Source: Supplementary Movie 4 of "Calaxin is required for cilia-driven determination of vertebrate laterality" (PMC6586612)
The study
Calaxin, encoded by Efcab1, is a calcium-binding protein associated with outer-arm dynein, a motor of cilia and flagella. The authors disrupted the gene in mice and zebrafish and examined several kinds of cilia and sperm flagella.

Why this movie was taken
Movies 3 and 4 are cited together for the motility of tracheal cilia. Movie 4 is most likely the Efcab1−/− mouse and Movie 3 its control; this is inferred from the order, as the genotype is not printed. According to the methods, trachea was opened, cut into pieces of about 3 mm, briefly treated with 5 mM DTT, rinsed, and viewed live in culture medium by differential interference contrast with a 40× or 100× objective. Single greyscale panel, with no fluorescent marker. The frame rate of this recording is not stated and no clock is printed; about half of the file's frames are duplicates. A white scale bar is drawn but its length is not given.

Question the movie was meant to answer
Do the cilia on this tracheal epithelium move, and if so, how?

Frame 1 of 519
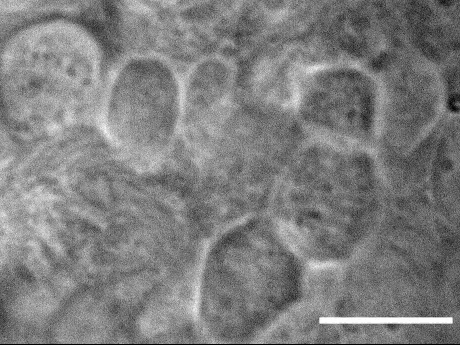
The mouse tracheal epithelium is seen here face-on, a mosaic of multiciliated cells and smooth-topped neighbours. The rounded or polygonal cells with crisp borders, some with granular interiors, show no cilia and are probably secretory (club-type) cells bulging toward the lumen. Between them, next to the domed cells, a multiciliated cell or a small group carries a carpet of cilia, visible without label as fine, roughly parallel streaks that curve and overlap.

In a normal airway, each multiciliated cell bears a couple of hundred 9+2 cilia. Dynein arms, powered by ATP, slide neighbouring doublet microtubules, and structural links convert the sliding into bending. Inner arms mainly shape the bend, while outer arms supply much of the power and beat frequency. Coordinated beating then moves mucus, most of which the DTT treatment should have loosened here. Calaxin binds calcium and associates with outer-arm dynein, so its loss could weaken, slow or reshape the beat, or leave it nearly normal if the arms remain largely in place. This tissue is probably Efcab1−/−.

At this moment the cells keep clear outlines and the ciliated surface is populated, so ciliary assembly has not been abolished. The curved streaks fit cilia caught mid-stroke or simply lying bent; one frame cannot establish beating.

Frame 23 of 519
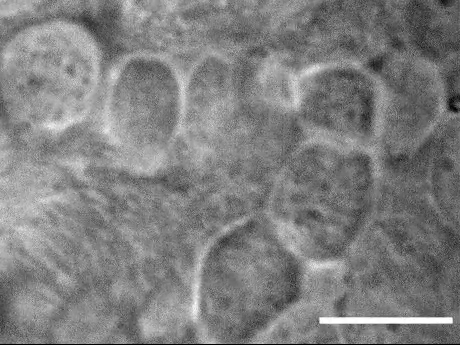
The tracheal cilia are moving, so dynein-driven bending is still at work in this tissue, and the curved streaks of the first frame are better read as cilia caught mid-stroke than as lying bent. In the large ciliated patch, overlapping arcs give way to straighter, more parallel shafts that fan out obliquely. Most of this change comes in the first half of the interval, and the new arrangement then shifts only modestly. Neighbouring domed cells hold their positions, which argues against tissue drift. The lower rim of the round granular cell also becomes clearer, probably as cilia sweep off it.

Many cilia realign together, which suggests local coordination, probably from shared basal-body orientation and hydrodynamic coupling. If this is the Efcab1 mutant, calaxin is not essential for tracheal ciliary movement. No full cycle is evident yet, so the power and recovery strokes cannot be assigned, and without a frame rate neither can beat frequency.

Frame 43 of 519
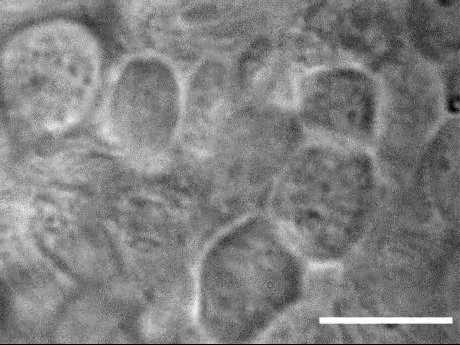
The tracheal cilia have gone on to another part of their stroke, so the earlier realignment was not a one-off displacement. In the large patch, the straight oblique shafts first lose their parallel order. Curved cilia then appear, with flatter streaks below the elongated domed cell and short streaks and dots in the patch centre. Movement quickens through the interval, with about a quarter more change per step at its end than at its start, so these bent cilia are probably caught in mid-swing rather than paused at a stroke reversal. The straighter form they left was the slower phase.

The dots are probably cilia standing steeply and seen nearly end-on, while streaks are shafts lying across the focal plane. The two long dark curves may be bent cilia bundles or a cell edge uncovered beneath them. Ciliary texture also shifts between the upper domed cells, while those cells stay put, so more than one patch is active.

Bent forms after straight ones fit an alternating beat driven by dynein sliding, but a repeat of the same sequence is needed to establish a cycle, and any calaxin defect needs the control.

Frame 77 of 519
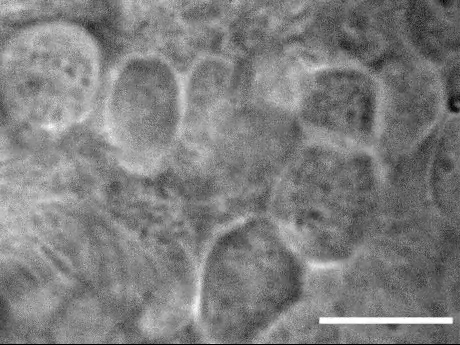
The tracheal cilia swing back toward the straighter, fanned arrangement seen earlier, so straight, bent and straight forms now follow one another as expected of a repeating beat. In the large patch, the bent shafts first break up into short, disordered streaks, then long, gently arched cilia sweep into a nearly parallel fan. That layout persists with smaller shifts, which again suggests fast reorientation followed by a slower phase. One recurrence supports a cycle but does not show that it is regular.

Toward the elongated domed cell, streaks give way to dots while the rest of the patch keeps its fan, so neighbouring cilia are probably out of phase, perhaps as a metachronal wave. The lower rim of that cell and the upper rim of its narrow neighbour also emerge, probably as cilia clear them.

If this is the mutant, dynein without calaxin can still drive bending in both directions; whether speed or bend shape is normal remains open.

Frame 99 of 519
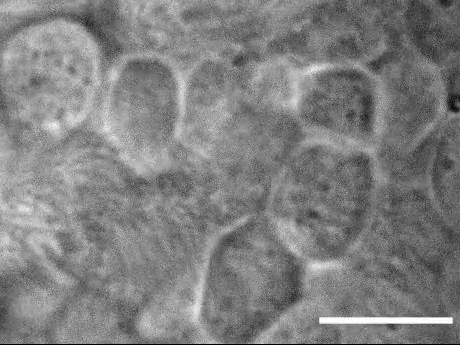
The tracheal cilia bend again out of the straight fan, so the large patch has now alternated between straight and bent forms twice, which strengthens the case for a repeating beat. The fan loses its order early in the interval, and curved shafts then sweep across the patch. Movement quickens from beginning to end, as it did when the cilia left the previous fan, so the fan looks like the slow phase and these bent cilia are still in mid-swing. By the end arcs lie between the round granular cell and the elongated domed cell, with short, strongly curved cilia on the patch's far side.

Below the elongated cell, the dots give way to fine oblique streaks. This fits cilia tilting from steep to flat, and makes fixed structures such as microvilli a less likely source of the dots. That cell's lower rim and its narrow neighbour's upper rim blur again, probably as cilia swing back over them.

The ciliary texture above the domed cells flattens into streaks, and faint parallel streaks appear beyond the large rounded cell, so movement probably extends to several multiciliated cells. If this is the mutant, losing calaxin leaves sustained, locally coordinated bending; subtler defects still need the control.

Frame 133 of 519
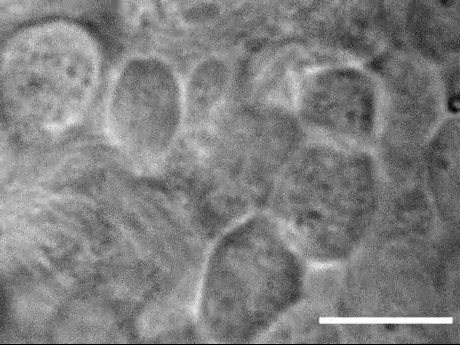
The tracheal cilia return to the fanned arrangement for a third time, so the large patch keeps alternating between bent and straighter forms, and a sustained beat is now the best reading. The curved shafts first lose their order, then an oblique, gently arched fan replaces them quickly. It persists with smaller shifts in curvature, again suggesting a fast swing followed by a slower phase. Which is the power stroke remains unclear, and the uneven sampling does not show whether cycles are regular.

Beside the upper angular domed cell, long curved streaks appear while the fan forms and then stay, probably cilia of a neighbouring multiciliated cell sweeping around the bulging cell. Beyond the large rounded cell, oblique streaks become clearer and then fade, which supports activity in a separate patch, probably at another phase. The narrow domed cell's outline sharpens, likely as cilia clear it.

If this is the mutant, dynein without calaxin sustains repeated bending; its efficiency remains untested here.

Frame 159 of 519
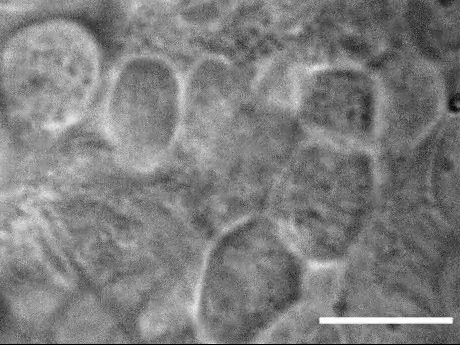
The tracheal cilia leave the fan again, making this the third departure from that arrangement in the large patch and further support for repeated bending. The fan loosens early, then the patch divides. On the side away from the domed cells, a few coarse, nearly parallel shafts emerge and persist with modest shifts in curvature, while closer to the elongated domed cell the cilia become short, wavy and differently oriented. The coarse shafts are probably several cilia moving as a bundle. The mixed directions suggest a phase difference within the patch, although cilia crossing at different heights could look similar. Change continues through the interval, so the fast-then-slow pattern is less clear here.

Beside the angular domed cell, long arcs straighten into oblique streaks and then shorten, while beyond the large rounded cell oblique streaks reappear and stay. These changes support activity in separate ciliary groups. If this is the mutant, bending continues without calaxin, but whether this uneven order is abnormal cannot be judged without the control.

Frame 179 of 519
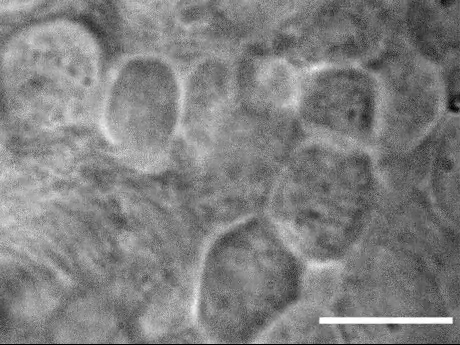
The tracheal cilia swing back into the fan, its fourth appearance in the large patch, so the mixed order of the last note was a passing stage of a continuing beat. The coarse shafts persist at first and then break up, and the short, wavy cilia beside them give way to finer, gently arched shafts that align by the end. Movement is fastest as the old arrangement is left and eases as the fan gathers. At the foot of the round granular cell the rhythm can now be timed: cilia return to nearly the same form about every 60 frames (near 52, 117 and 179). The cilia beside the polygonal cell do not share it, since their best match lies about 163 frames back, which hints at a much slower beat there.

The round granular cell loses its lower rim late on, probably as cilia sweep over it. Beside the angular domed cell, a small rounded cell becomes distinct, likely as neighbouring cilia clear it. Beyond the large rounded cell, the oblique streaks fade again.

If this is the mutant, dynein without calaxin can bring cilia from mixed directions back into shared alignment, though beat quality still needs the control.

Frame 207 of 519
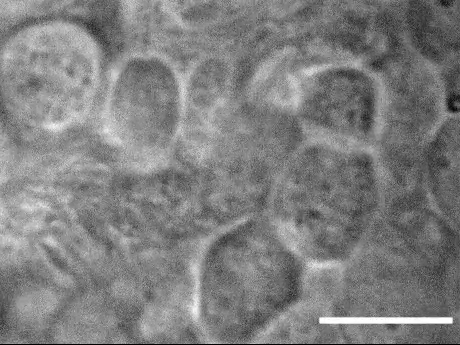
The tracheal cilia leave the fan for the fourth time and return to a bent arrangement much like the first bent phase, so both ends of the stroke now seem to recur. The fan in the large patch frays early. By mid-interval, flatter arcs lie below the elongated domed cell and short streaks and dots fill the patch centre, and movement then quickens rather than settling. The dots are probably steep cilia seen nearly end-on.

The patch does not keep one rhythm. On its far side, cilia have passed through this form about every 50-60 frames (near 49, 95 and 148), but in the centre and beside the polygonal cell they regain it only now, after about 163 frames. Those cilia probably belong to other cells with a slower beat.

The round granular cell regains its full lower rim as the fan disappears, whereas earlier the rim cleared as the fan formed. The cilia over it are therefore probably not locked to one phase of the main patch. A coarse streak at the patch's far edge stays nearly in place throughout, so part of it may be a cell border or less mobile cilia rather than a swinging bundle.

Beside the angular domed cell, long arcs re-form, supporting repeated bending in that group too. If this is the mutant, reversals continue without calaxin, but normal beat quality remains unproven.

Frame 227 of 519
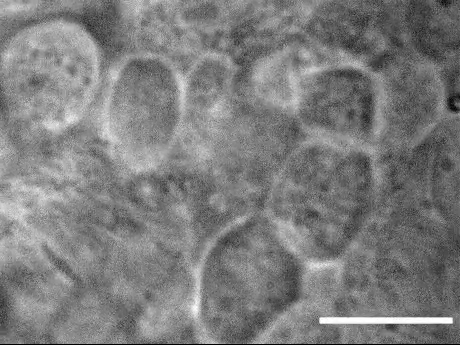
The tracheal cilia swing back toward the fan for a fifth time, so the large patch has returned from its bent form once more and the beat shows no sign of stopping. The flat arcs and bent shafts persist briefly and lose their order by mid-interval. Finer oblique shafts then begin to align, although the fan is still looser than in some earlier cycles. Movement stays among the quickest so far throughout, so this looser order comes while the cilia are still swinging, not during a slow return.

The coarse dark streak at the patch's far edge keeps its place and angle through both forms, which fits either a cell border or a bundle of cilia holding still. A bright dot below the elongated domed cell appears midway and stays, perhaps a steep cilium or something uncovered beneath the cilia.

The narrow domed cell and the small cell beside the angular one sharpen late, probably as neighbouring cilia clear them. Beyond the large rounded cell, oblique streaks appear and then fade, supporting separate activity there. If this is the mutant, calaxin is dispensable for repeated beating, not necessarily for its normal speed or shape.

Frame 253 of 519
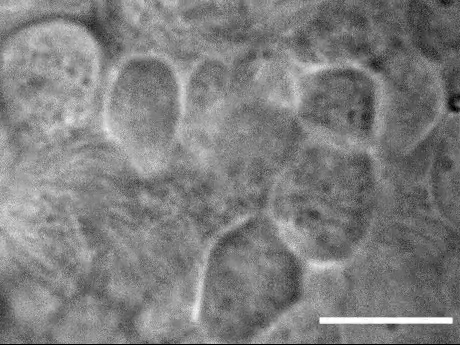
The tracheal cilia first complete their fifth fan and then bend out of it, so the large patch passes through both a gathering and a departing phase here. Oblique shafts align through mid-interval, and movement, quick at first, eases as they do. Late on, the alignment breaks up: flatter arcs sweep between the round granular cell and the elongated domed cell, while shorter, curved cilia take over farther from them.

The coarse dark streak is joined by parallel shafts as the fan tightens, shifts sideways and has gone by the end. A cell border would not do this, so it is more likely a bundle of cilia that stays put for part of the cycle. The bright dot below the elongated cell also vanishes, favouring a cilium over a fixed structure.

The round cell's lower rim blurs, and the narrow domed cell and the small cell beside the angular one lose definition late, probably as cilia sweep over them. If this is the mutant, bending without calaxin still includes shared realignment followed by dispersal; whether that timing is normal needs the control.

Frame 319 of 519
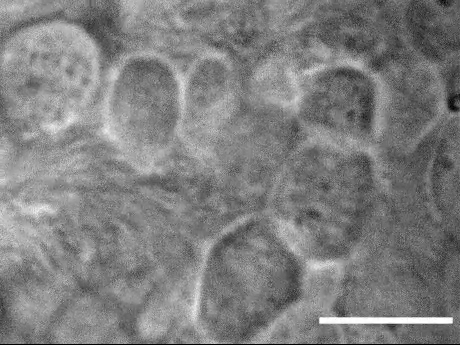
The tracheal cilia pass through another complete alternation, so the large patch goes from bent to fanned and back without any sign of fatigue. The bent shafts first lose their order and give few clear streaks, probably because cilia stand steeply or cross at mixed angles. Straight oblique shafts then align into a sixth fan, hold for a short phase, and loosen. By the end, flat arcs lie between the round granular cell and the elongated domed cell, with short, curved cilia farther away.

The dark band below the elongated cell, present since the start but faint early in this interval, deepens as the fan forms and persists as it loosens. It is probably the shaded foot of the bulging cell, more or less covered by cilia. The round cell's lower rim clears before the fan, is partly swept over as the fan loosens, and reappears, further evidence that its cover is not tied to one phase of the main patch. Beyond the large rounded cell, oblique streaks come and go again.

If this is the mutant, the dynein machinery without calaxin still repeats both bends, but without a frame rate or control, subtler changes in frequency or waveform could be missed.

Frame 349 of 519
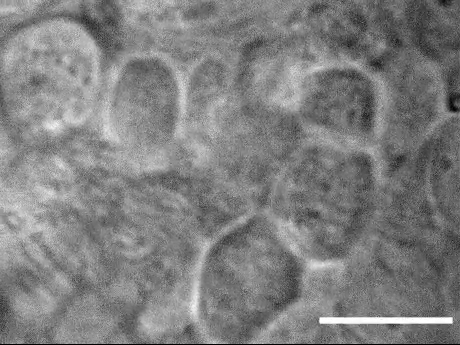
The tracheal cilia move from the bent form into a mixed arrangement rather than a full fan. The flat arcs between the round granular cell and the elongated domed cell last for most of the interval, then break into short, mottled streaks. Coarse oblique shafts build up gradually on the far side and are nearly parallel by the end, while short, hooked cilia lie closer to the polygonal cell. The split is best explained by different rhythms within the patch. Cilia at the foot of the round cell are repeating their form of about 56 frames earlier, and those on the far side that of about 63 frames earlier, whereas cilia in the centre and beside the polygonal cell match themselves only about 160-170 frames back. They therefore drift in and out of alignment.

The dark band below the elongated cell persists as these cilia rearrange, which makes an uncovered edge or gap more likely than flattened cilia. A dark arc forms late around the small cell beside the angular one, and oblique streaks return beyond the large rounded cell, fitting activity in separate groups.

If this is the mutant, bending without calaxin continues; whether this split order is abnormal needs the control.

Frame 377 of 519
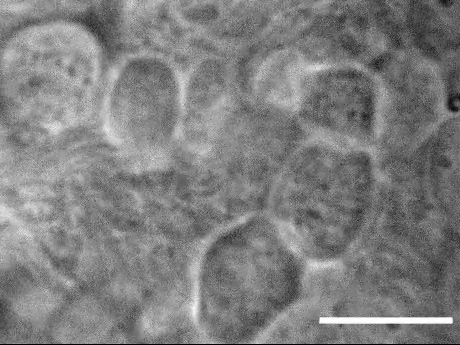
The tracheal cilia pass through a seventh fan and bend out of it again, so the mixed order of the last note was passing rather than a lasting loss of alignment. In the large patch, the coarse shafts and short, hooked cilia first lose their arrangement. Finer oblique shafts then align across most of the patch by mid-interval, when movement is slowest, but hold only briefly. By the end, flat arcs lie between the round granular cell and the elongated domed cell, with short, mixed-angle cilia farther away.

The dark band below the elongated cell survives both forms, so it is probably a cell edge or gap rather than cilia. The round cell's lower rim blurs as the fan forms, probably under sweeping cilia, and is returning by the end. The small cell beside the angular one gains a full outline late, likely as neighbouring cilia clear it.

If this is the mutant, dynein without calaxin still brings many cilia into shared alignment and out again; the brevity of this fan cannot be called a defect without the control.

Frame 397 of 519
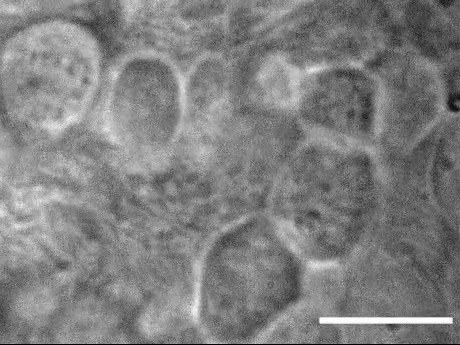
The tracheal cilia leave the bent form for a mixed arrangement, and move as fast as at any time so far. The flat arcs between the round granular cell and the elongated domed cell persist early, then fade by mid-interval as loose oblique shafts appear. These never tighten into a full fan, probably because the cilia near the round cell, repeating about every 56-60 frames, and those beside the polygonal cell, which last matched this form about 160 frames ago, do not reach alignment together. On the far side, the coarse streak holds at first and then breaks up into wavy, curved cilia, further support for a temporarily slow bundle rather than a cell border.

The dark band below the elongated cell breaks up into mottled spots, so cilia probably contribute to it, over an edge that stays put. The round cell's lower rim clears completely, likely as cilia sweep off it. Long oblique streaks form late above the small cell beside the angular one, while streaks beyond the large rounded cell come and go, fitting separate ciliary groups.

If this is the mutant, bending persists without calaxin; whether such unequal rhythms are abnormal needs the control.

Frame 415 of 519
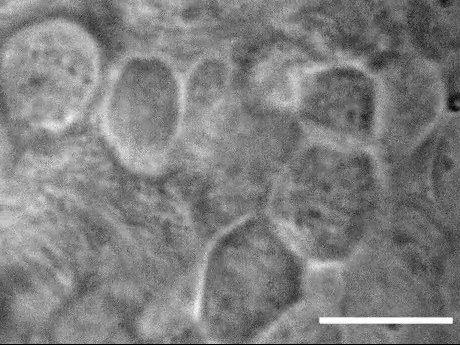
The tracheal cilia resolve their mixed arrangement into an eighth fan, so the loose order of the last note was passing rather than a failed alignment. In the large patch, the wavy cilia on the far side straighten first. Oblique shafts then gather by mid-interval and extend toward the polygonal cell. Movement stays among the quickest of the recording and eases only slightly at the end, so alignment spreads step by step across the patch although the cilia are not beating slowly.

Below the elongated domed cell, mottled spots give way to oblique streaks while the cell's lower rim sharpens. Steep cilia probably tilt flat and clear the rim, while the dark edge beneath keeps its place. The round cell's lower rim stays visible, although it blurred during an earlier fan, so its covering cilia still seem to keep their own time.

Above the small cell beside the angular one, long streaks break into short dots, then arcs form around it, fitting a bending neighbouring group. If this is the mutant, dynein without calaxin still restores shared alignment; whether the stepwise gathering is normal needs the control.

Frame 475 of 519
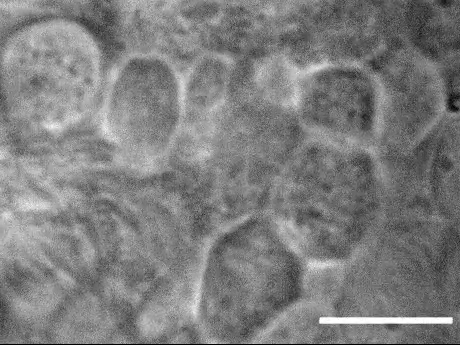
The tracheal cilia leave their eighth fan, bend, realign and bend again, so the beat continues. In the large patch, the fan loosens early and its shafts lose contrast, probably as cilia stand steeply or cross. Flat arcs then sweep below the round granular and elongated domed cells. From mid-interval, gently arched shafts lie nearly parallel across the patch centre, among the best order seen there, and they curve more strongly by the end. These central cilia are repeating their form of about 160 frames earlier, whereas those near the round cell and on the far side match themselves about 55 frames back, so the slow and fast groups still share the patch.

The dark band below the elongated cell deepens again as the arcs flatten and that cell's lower rim blurs, so sweeping cilia probably help make it. The coarse streak fades and returns at the same angle, fitting a bundle that pauses at a preferred position.

The small cell beside the angular one becomes compact and distinct late, while streaks beyond the large rounded cell fade, again suggesting separate ciliary groups. If this is the mutant, dynein without calaxin still drives repeated reversals; whether the unequal rates reflect weaker coordination cannot be told without the control.

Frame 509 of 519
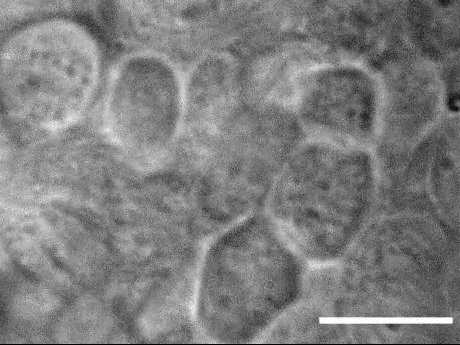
The tracheal cilia leave the bent form and gather into another loose fan, so the beat is still running near the end of the recording. In the large patch, the strong curves in the centre fade first and the cilia pass through a low-contrast, mixed stage. Gently arched oblique shafts then align late in the interval and have begun to break into shorter streaks by its end. The coarse streak on the far side outlasts most of this rearrangement, then shortens and splits, again fitting a bundle that pauses rather than a fixed border.

The small cell beside the angular one loses its compact outline as long arcs form around it, probably neighbouring cilia sweeping over it. Curved streaks also strengthen beyond the polygonal cells, supporting activity in a separate group.

If this is the mutant, tracheal cilia can sustain repeated, locally coordinated bending without calaxin, probably because enough dynein function remains. Normal frequency, waveform and mucus transport are not established by this movie alone.

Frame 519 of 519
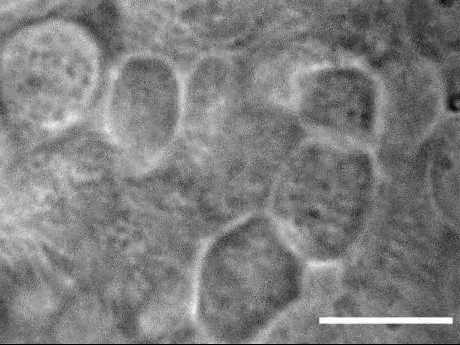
The tracheal cilia are still moving when the recording ends, leaving the loose fan for a mixed arrangement. In the large patch, the arched shafts give way to short, mottled streaks at a steady and fairly quick pace, without a pause at the start. The coarse streak on the far side keeps roughly its angle throughout, so the shortening and splitting noted earlier did not mean that it had begun to swing away.

Beyond the polygonal cells, a broad arc gives way to oblique streaks that later fade, and a small angular area beside those cells becomes outlined, probably as cilia clear it. The narrow domed cell's upper rim also sharpens. These changes again fit separate ciliary groups.

So these cilia move, with repeated bending that is shared within each group but differs in rate between groups: about 55-60 frames per cycle near the round cell and on the far side, and about 165 beside the polygonal cell. If this is the mutant, calaxin is not required for bending itself, probably because enough outer- and inner-arm dynein still works. Normal frequency, waveform and transport need a known frame rate and the control.

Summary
Multiciliated cells of the mouse trachea share the surface with smooth, domed neighbours, probably secretory. In normal cilia, ATP-powered dynein arms slide doublet microtubules, and structural links turn sliding into bending. Outer arms mainly supply power and frequency, while inner arms shape the bend.

The cilia kept moving throughout, while the domed cells held their positions. In the large patch, straighter, fanned cilia (around frames 23, 77, 133, 179, 240, 293, 365, 415 and 509) alternated with bent ones (around 43, 99, 207, 253, 319, 377 and 475). In the early cycles the fan was the slow phase and the bent forms were passed at speed.

The patch did not keep one rhythm. Cilia on its far side repeated about every 54 frames and those beside the round granular cell about every 60, but those in the centre and beside the polygonal cell only about every 165. The group above the domed cells took about 75 frames and the one beyond the polygonal cells about 75-83. The mixed arrangements (159, 349, 397) are therefore probably groups drifting in and out of alignment. Times are frame numbers because the frame rate is unknown.

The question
The movie answers the question partly. The cilia move, and they do so rhythmically: the same forms return many times to frame 519, in both halves of the recording. Bending is shared within a group, probably through common basal-body orientation and hydrodynamic coupling, but rates differ about threefold between groups, so no single wave organises the whole patch.

If this is Efcab1−/−, as inferred from movie order, calaxin is not required for tracheal cilia to bend. Later papers describe abnormal tracheal cilia in calaxin-mutant mice, with outer arms that look mostly intact (PMC10139691). The unequal rates are not by themselves a mutant sign. In Movie 3, the presumed control, groups also repeat at different intervals (about 22, 33 and 62-72 frames), and one area of fine streaks and dots, probably cilia, stays still throughout. Nothing in either movie confirms the genotype order. Frequency needs a frame rate, waveform needs single cilia seen from the side, and transport needs tracers.

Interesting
Neighbouring groups beat at different rates, not merely at different phases. The round cell's lower rim clears with the fan at frame 23 but blurs as a fan forms near 365, because its cover keeps a rhythm of about 62 frames. Confidence is high for the rates, moderate that each group is a separate cell. Possible causes are differing cell states, damage during preparation or weak coupling. In ferret trachea, a calaxin inhibitor abolished metachronal waves (PMC11444503), so frequency maps over many fields of known genotype would be a useful test.

Some cilia may pause as a bundle. A coarse streak on the patch's far side returns at the same angle and outlasts other rearrangements (185-235, 440-475, 489-519), yet drifts sideways around 240-260, unlike a cell border. This could be a resting position, residual mucus or a focal effect; confidence is low to moderate. High-speed side views, with varied DTT treatment or viscosity, would separate these.

Domed cells may steer nearby cilia. Arcs form around the small cell beside the angular one (133, 207, 509), perhaps from obstruction or simply crossing cilia; confidence is low. Bead tracking with secretory and ciliary markers could test this, comparing flow around domed cells with flow over flat regions.

